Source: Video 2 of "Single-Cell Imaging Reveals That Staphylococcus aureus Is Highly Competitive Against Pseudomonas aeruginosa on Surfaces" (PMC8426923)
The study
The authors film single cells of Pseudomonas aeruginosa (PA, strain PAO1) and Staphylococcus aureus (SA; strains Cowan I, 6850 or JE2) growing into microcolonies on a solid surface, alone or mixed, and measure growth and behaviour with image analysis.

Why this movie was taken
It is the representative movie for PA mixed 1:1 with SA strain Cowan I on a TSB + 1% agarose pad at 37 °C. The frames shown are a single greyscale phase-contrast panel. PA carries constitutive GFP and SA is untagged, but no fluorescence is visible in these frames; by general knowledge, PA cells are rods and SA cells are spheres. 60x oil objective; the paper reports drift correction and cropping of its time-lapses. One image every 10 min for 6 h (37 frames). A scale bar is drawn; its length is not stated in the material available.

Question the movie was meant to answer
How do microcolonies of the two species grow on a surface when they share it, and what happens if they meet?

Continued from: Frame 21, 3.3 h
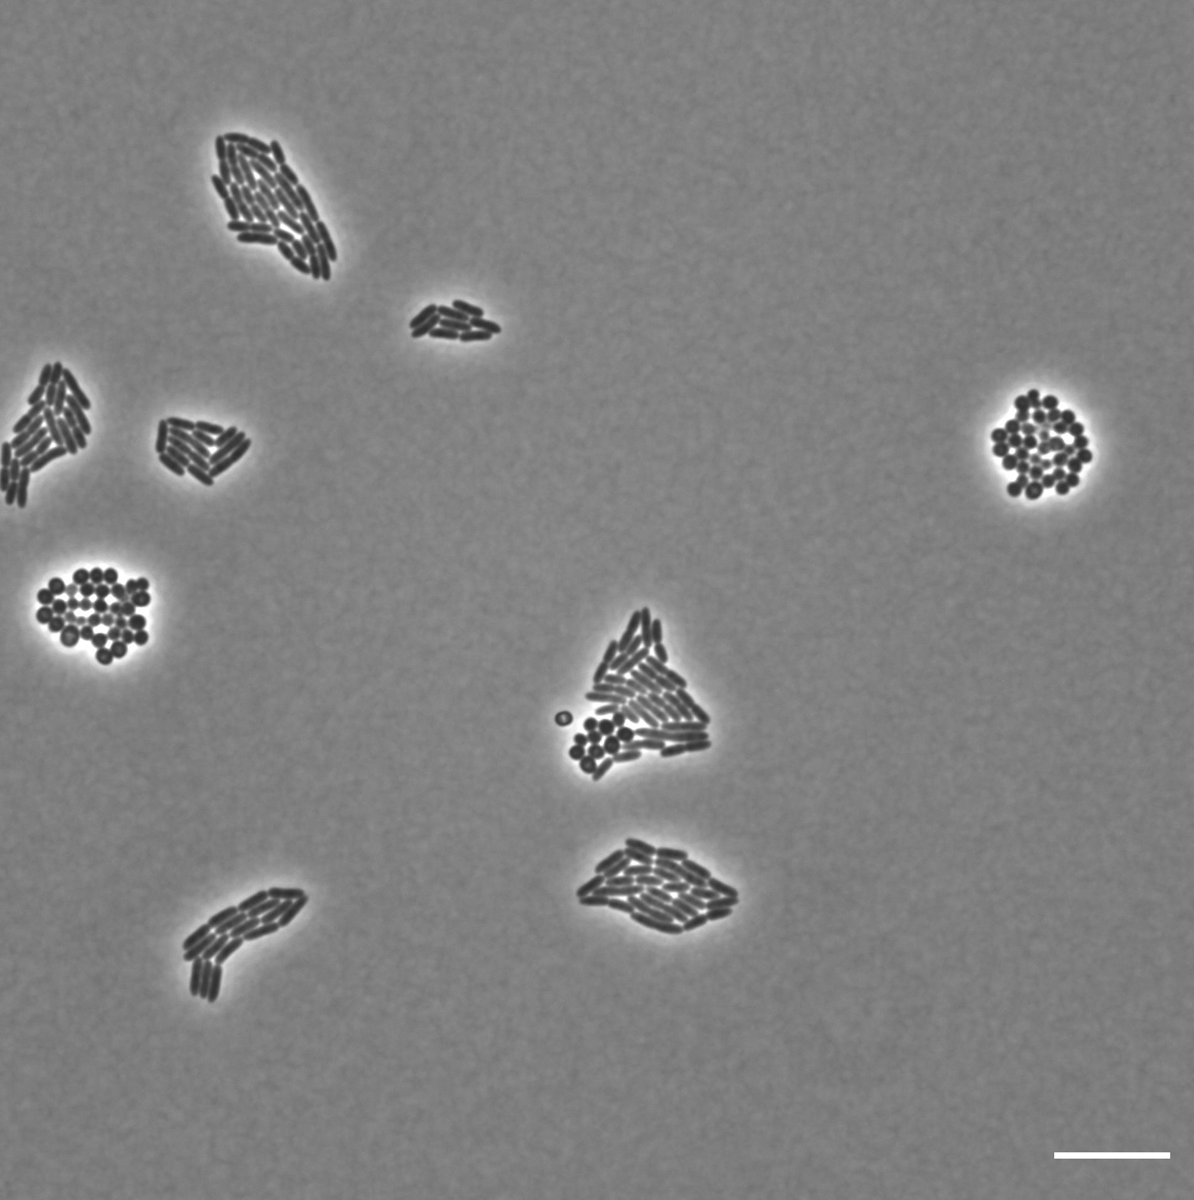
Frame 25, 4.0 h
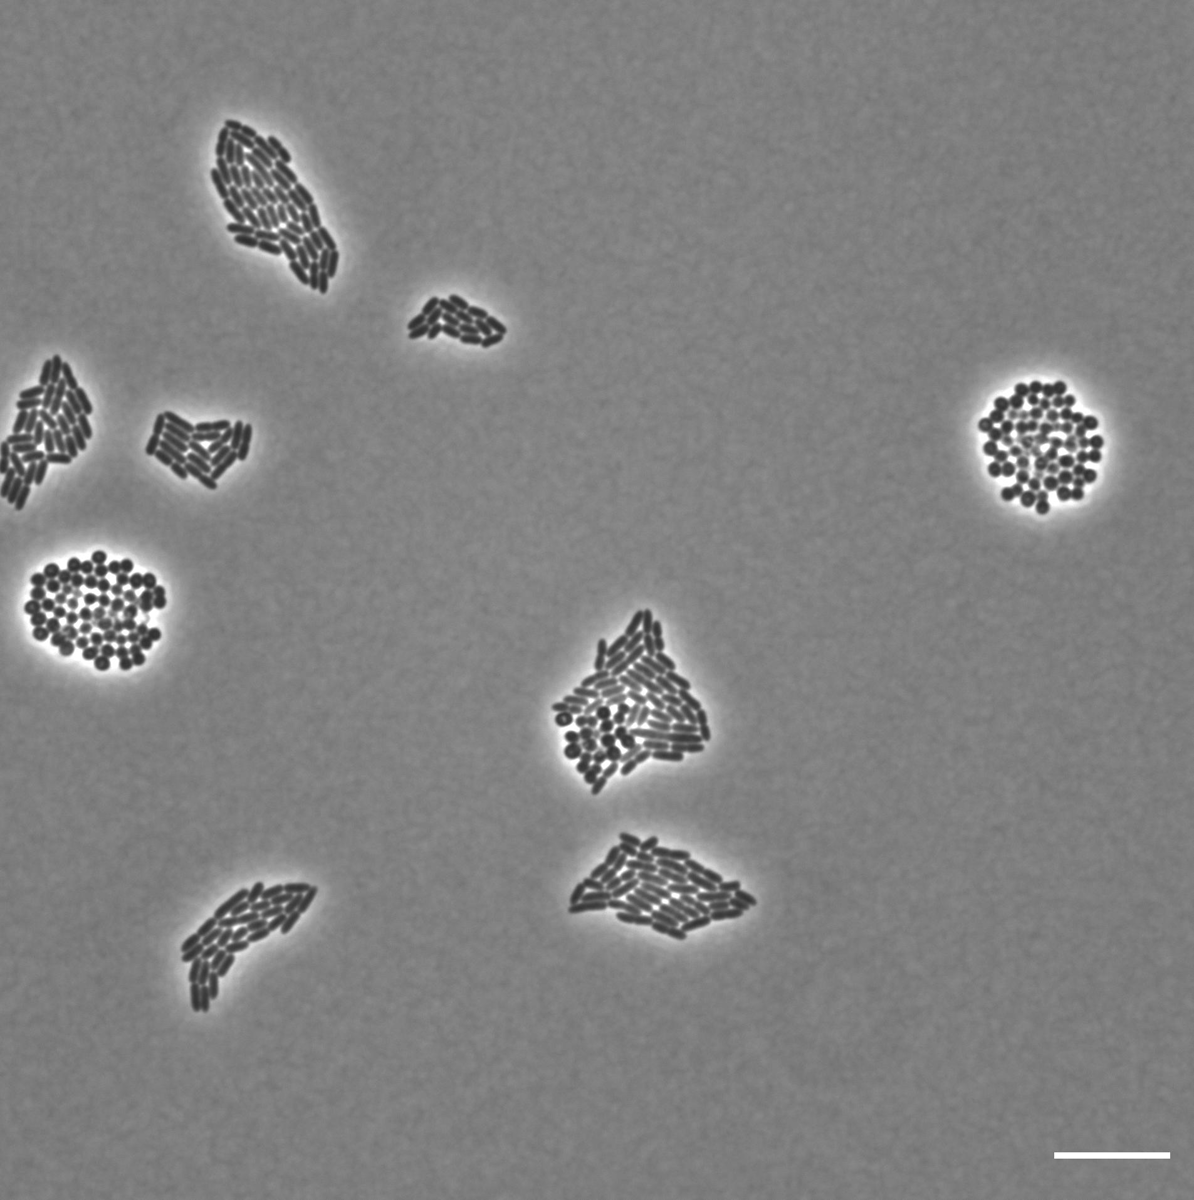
*Pseudomonas aeruginosa* has braked abruptly, and *S. aureus* has slowed too but keeps multiplying. Until about 3.2 h the rod rafts doubled in area every 30 min or so; by 3.5 h all four separate rafts have dropped together to a doubling time of roughly two to three hours or more, gaining about 15–25% over these 40 min. Their cells divide into visibly shorter daughters, so division is outpacing elongation. Rafts far from the cocci do this too, and rods filmed without *S. aureus* brake just as sharply, so neither contact nor the other species is the trigger. Oxygen depletion under the pad is a plausible cause: oxygen is expected to fall in sealed pads (PMC3073907), and rods rely mainly on respiration whereas *S. aureus* can also ferment. Oxygen was not measured, and exhaustion of preferred nutrients is an alternative.

The left and isolated *S. aureus* clusters each gain roughly half again as many cells, about half their earlier rate. The contacted cluster goes from about twelve to about twenty, so neither inhibition nor lysis is evident after about 1.5 h of contact.

Between 3.7 and 3.8 h, the mixed colony's rods push around the cocci by about a cell length and reach the undivided single coccus, while the far edge barely moves. Such an abrupt one-sided shift amid slow growth suggests released compression or pilus-driven crawling, but does not establish attraction.

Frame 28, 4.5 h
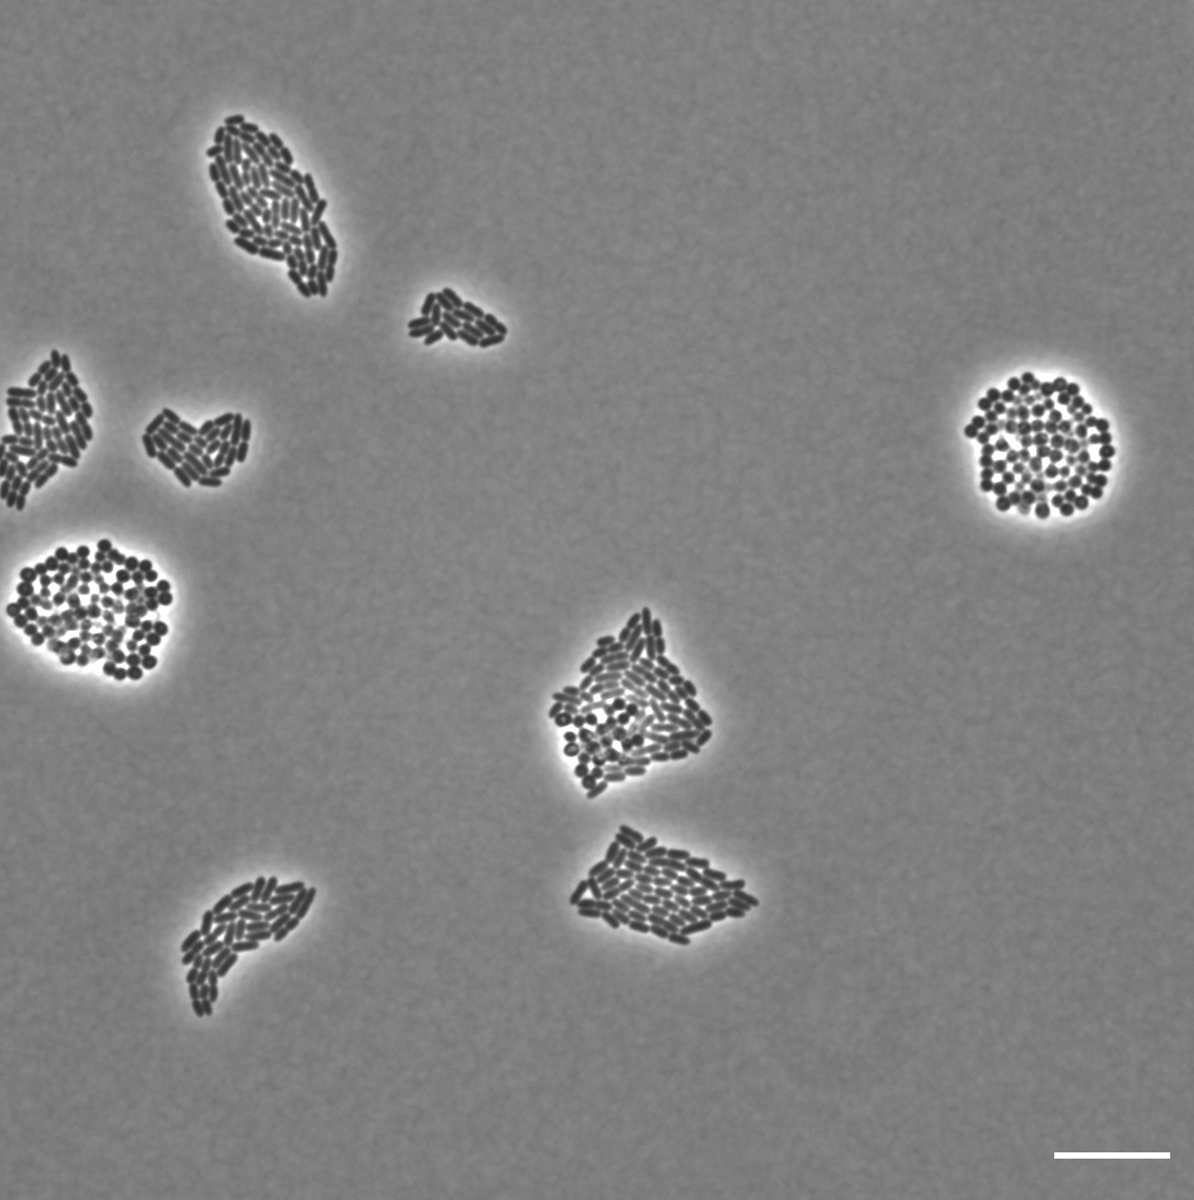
*Pseudomonas aeruginosa* keeps growing slowly while dividing faster than it elongates, and *S. aureus* away from the rods outpaces it. Rod rafts gain about 11–16% in area in 30 min, whereas before 3.2 h they nearly doubled in that time, and long cells are replaced by shorter daughters. This looks like reductive division, probably the completion of chromosome cycles begun during faster growth. The heart-shaped raft closes its internal gap as daughters reorient. Nearby cocci still expand by about a third, though also more slowly than before, so the pad is not wholly exhausted; a limit that hits rods harder, such as oxygen, remains plausible.

The left and isolated *S. aureus* clusters each gain roughly a third in area, their edges advancing steadily. The contacted cluster adds only a few cells to its twenty or so, the first hint that it is lagging. Rod confinement, local nutrient competition or secreted toxins could explain this, but paler, crowded cells make counting unreliable. One edge coccus has developed a lighter centre, like the one the undivided single has shown throughout; this could be stress or focus, without clear lysis. Rods line the lower flank but leave the outer side open, so no sustained advance around the cocci is evident.

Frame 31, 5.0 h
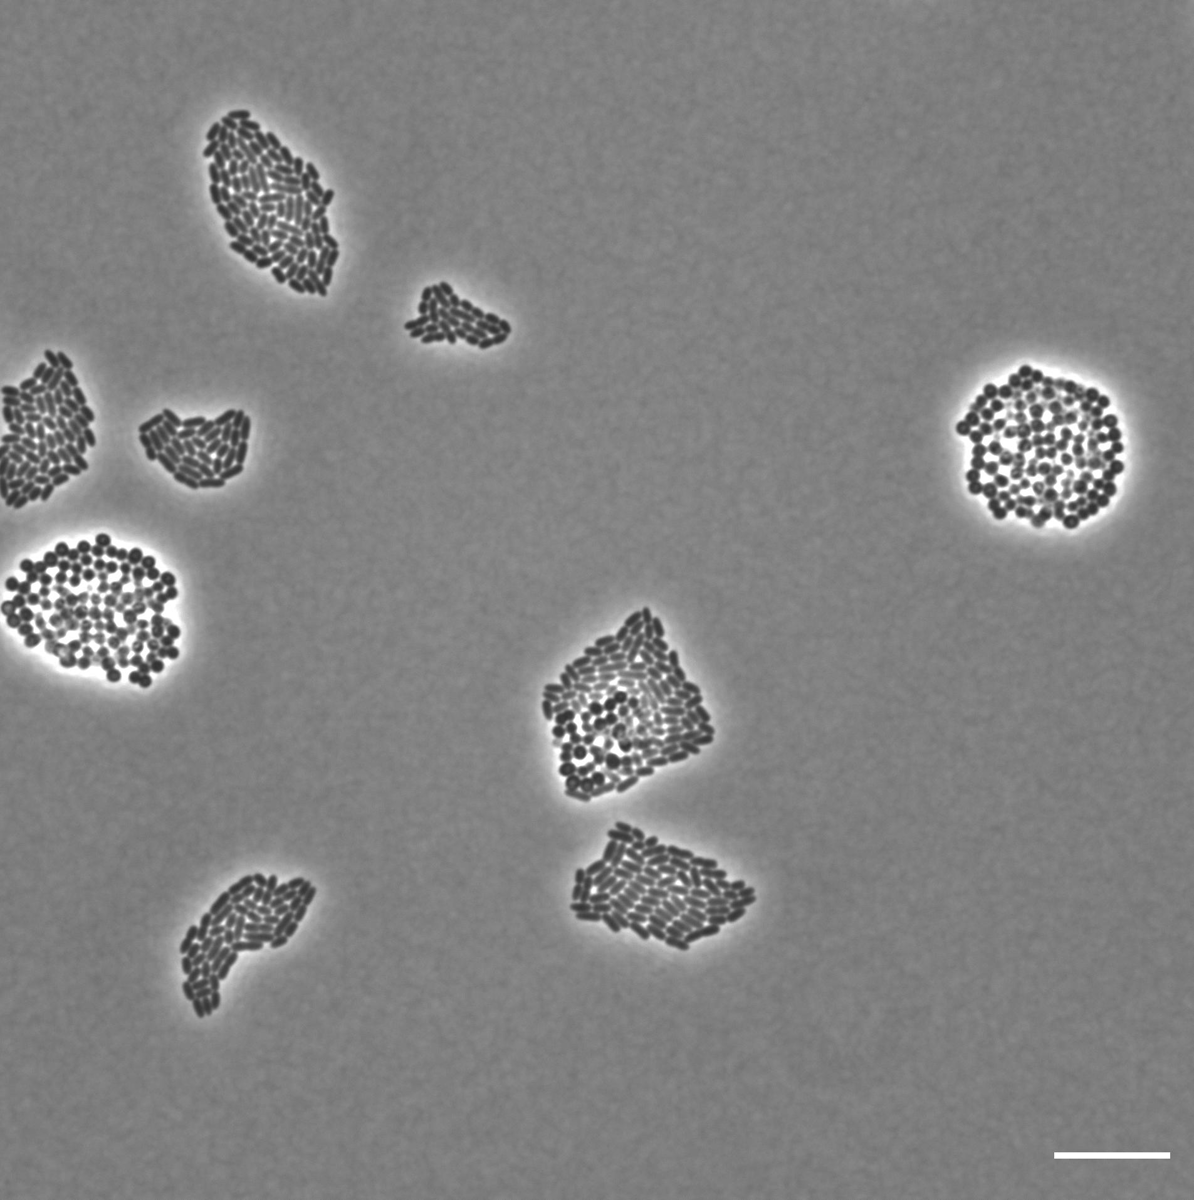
*Staphylococcus aureus* is expanding faster than *Pseudomonas aeruginosa*, which subdivides and repacks while still growing slowly. The isolated cluster widens by about a coccus diameter, gaining roughly a quarter in area, and the left cluster also spreads. Rod rafts gain about 10–16% as their cells shorten. The upper raft's notch persists to 4.8 h and is largely filled by 5.0 h, as short daughters pack more easily. This supports a limit that weighs more on rods, probably oxygen, although each species' usable nutrients could also differ.

The long-undivided single coccus has probably divided at last. It keeps its ring-like outline to 4.8 h, then at 5.0 h becomes a darker, two-lobed pair in the same place, more than an hour after rods reached it. It was therefore slow to start rather than dead, and contact did not prevent its division.

The contacted cluster goes from about 25 to the low thirties, so its lag has not persisted. A gap opens among its cocci by 4.8 h and shrinks by 5.0 h, suggesting shifting cells rather than lasting loss. One faint, coccus-sized body appears on the open edge at 4.7 h and stays pale. It may be a lysed cell, but similarly faint cells occur in the left cluster before any rod touches it, so a raised or unfocused coccus is as likely. Rods curl around both corners, but the outer side remains open.

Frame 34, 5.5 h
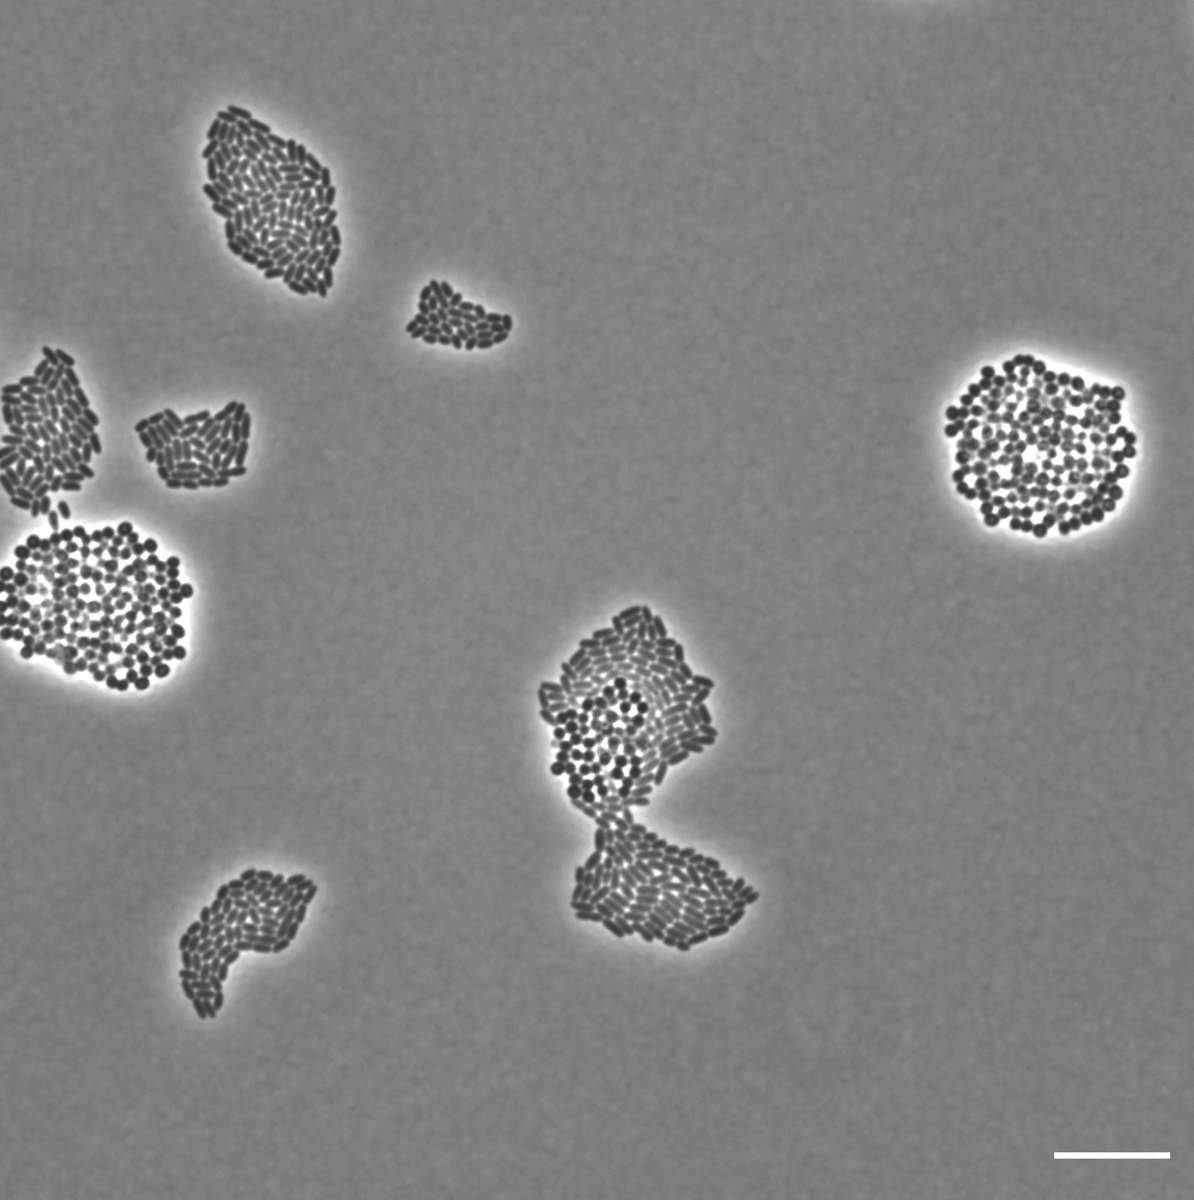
*Pseudomonas aeruginosa* rods now make two new links across gaps while their rafts gain only about 10–13% in area. Between the mixed colony and the raft below it, a rod lies in the gap at 5.2 h, a thin bridge forms by 5.3 h and a short neck of rods by 5.5 h. At the left edge, the raft is still closed at 5.3 h, yet ten minutes later several rods have spread loosely into the gap and one reaches the left *S. aureus* cluster. Such slow growth cannot move cells that fast. In other work, rods leave their raft as single cells on nearing *S. aureus*, using type IV pili (PMC6910820), so crawling is possible. Alternatively, fluid joining beneath lifted agarose could pull cells across once gaps narrow. Both breakouts face cocci, but the first also joins rods to rods, and rods filmed alone form a similar neck between two rafts within one frame interval. Cocci are therefore not needed for such bridging, and attraction remains unproven.

*S. aureus* keeps dividing: the isolated cluster gains roughly a quarter to a third in area, and the left cluster advances, helping to narrow its gap. The contacted cluster also holds visibly more cocci, without spreading lysis, so no lasting inhibition is evident.

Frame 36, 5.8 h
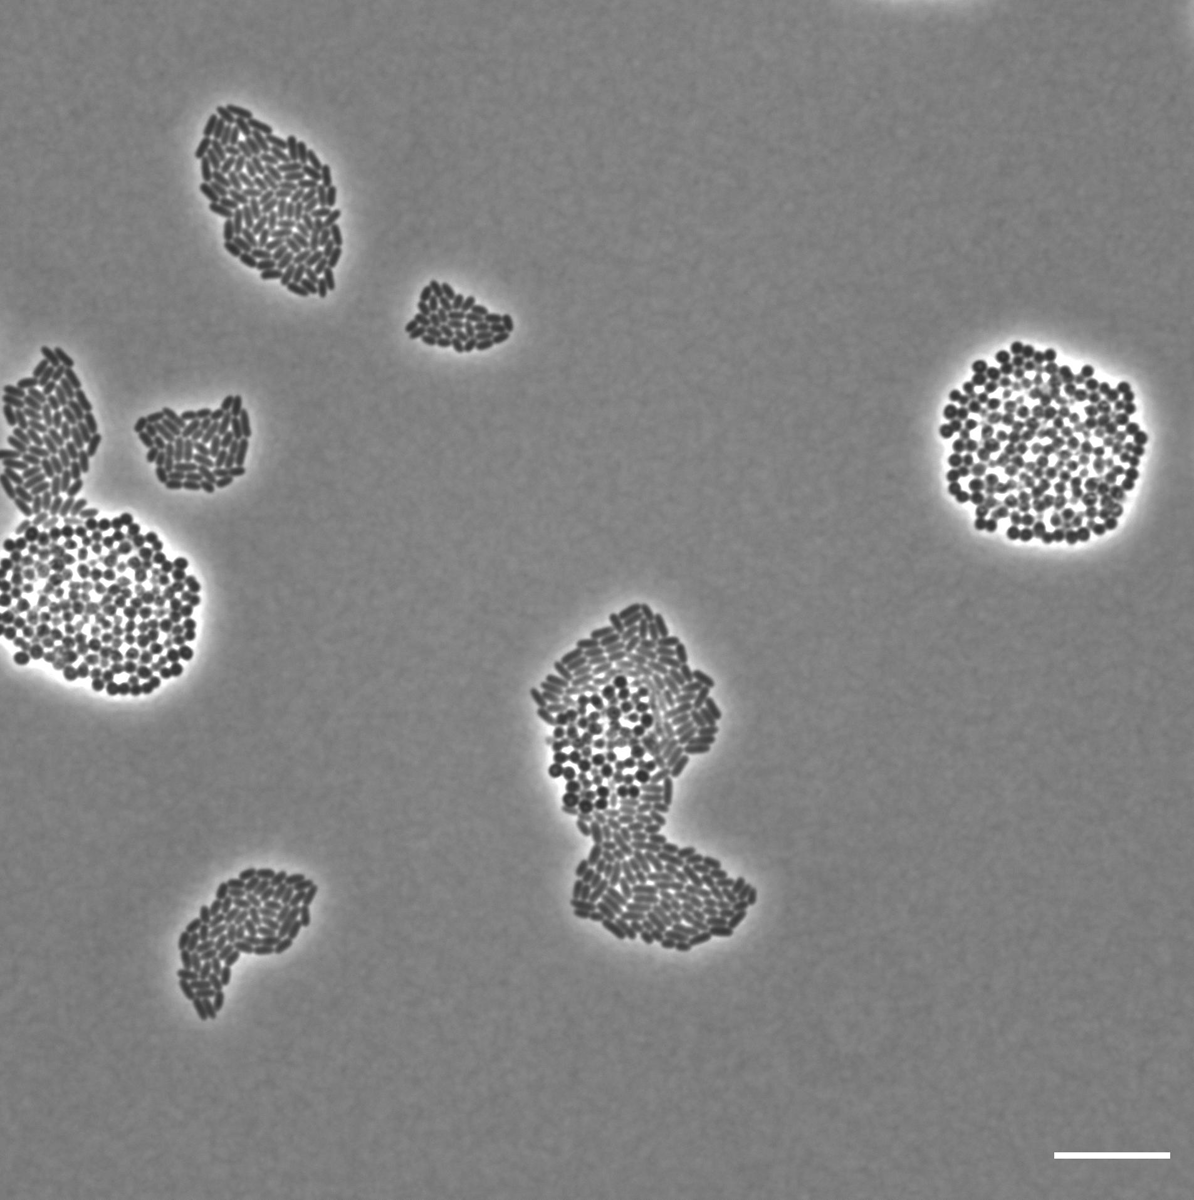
*Pseudomonas aeruginosa* consolidates both new links mainly by redistributing cells, as separate rafts gain only about 5–7% in these 20 min. Between the mixed colony and the raft below it, the thin neck becomes a band several rods wide, while that raft's outer edge and tip hold still. At the left edge, the few loose rods are a tighter group at 5.7 h and a continuous pale band along the *S. aureus* cluster's upper border by 5.8 h, as the raft feeding it tapers toward the contact.

Rods fill gaps beside the cocci but none strays onto open agarose, and the separate rafts stay compact. This fits pilus crawling biased or retained at contact, but equally cells drawn through fluid beneath agarose lifted between neighbouring colonies of either species. The paler rods there hint at altered height, though phase halos could also pale them.

The isolated *S. aureus* cluster gains roughly a fifth in area, and the left one advances despite contact. The surrounded cluster also widens without spreading lysis; the faint body on its open edge persists but is not joined by obvious others. *P. aeruginosa* hems the cluster in but does not evidently kill it on this timescale.

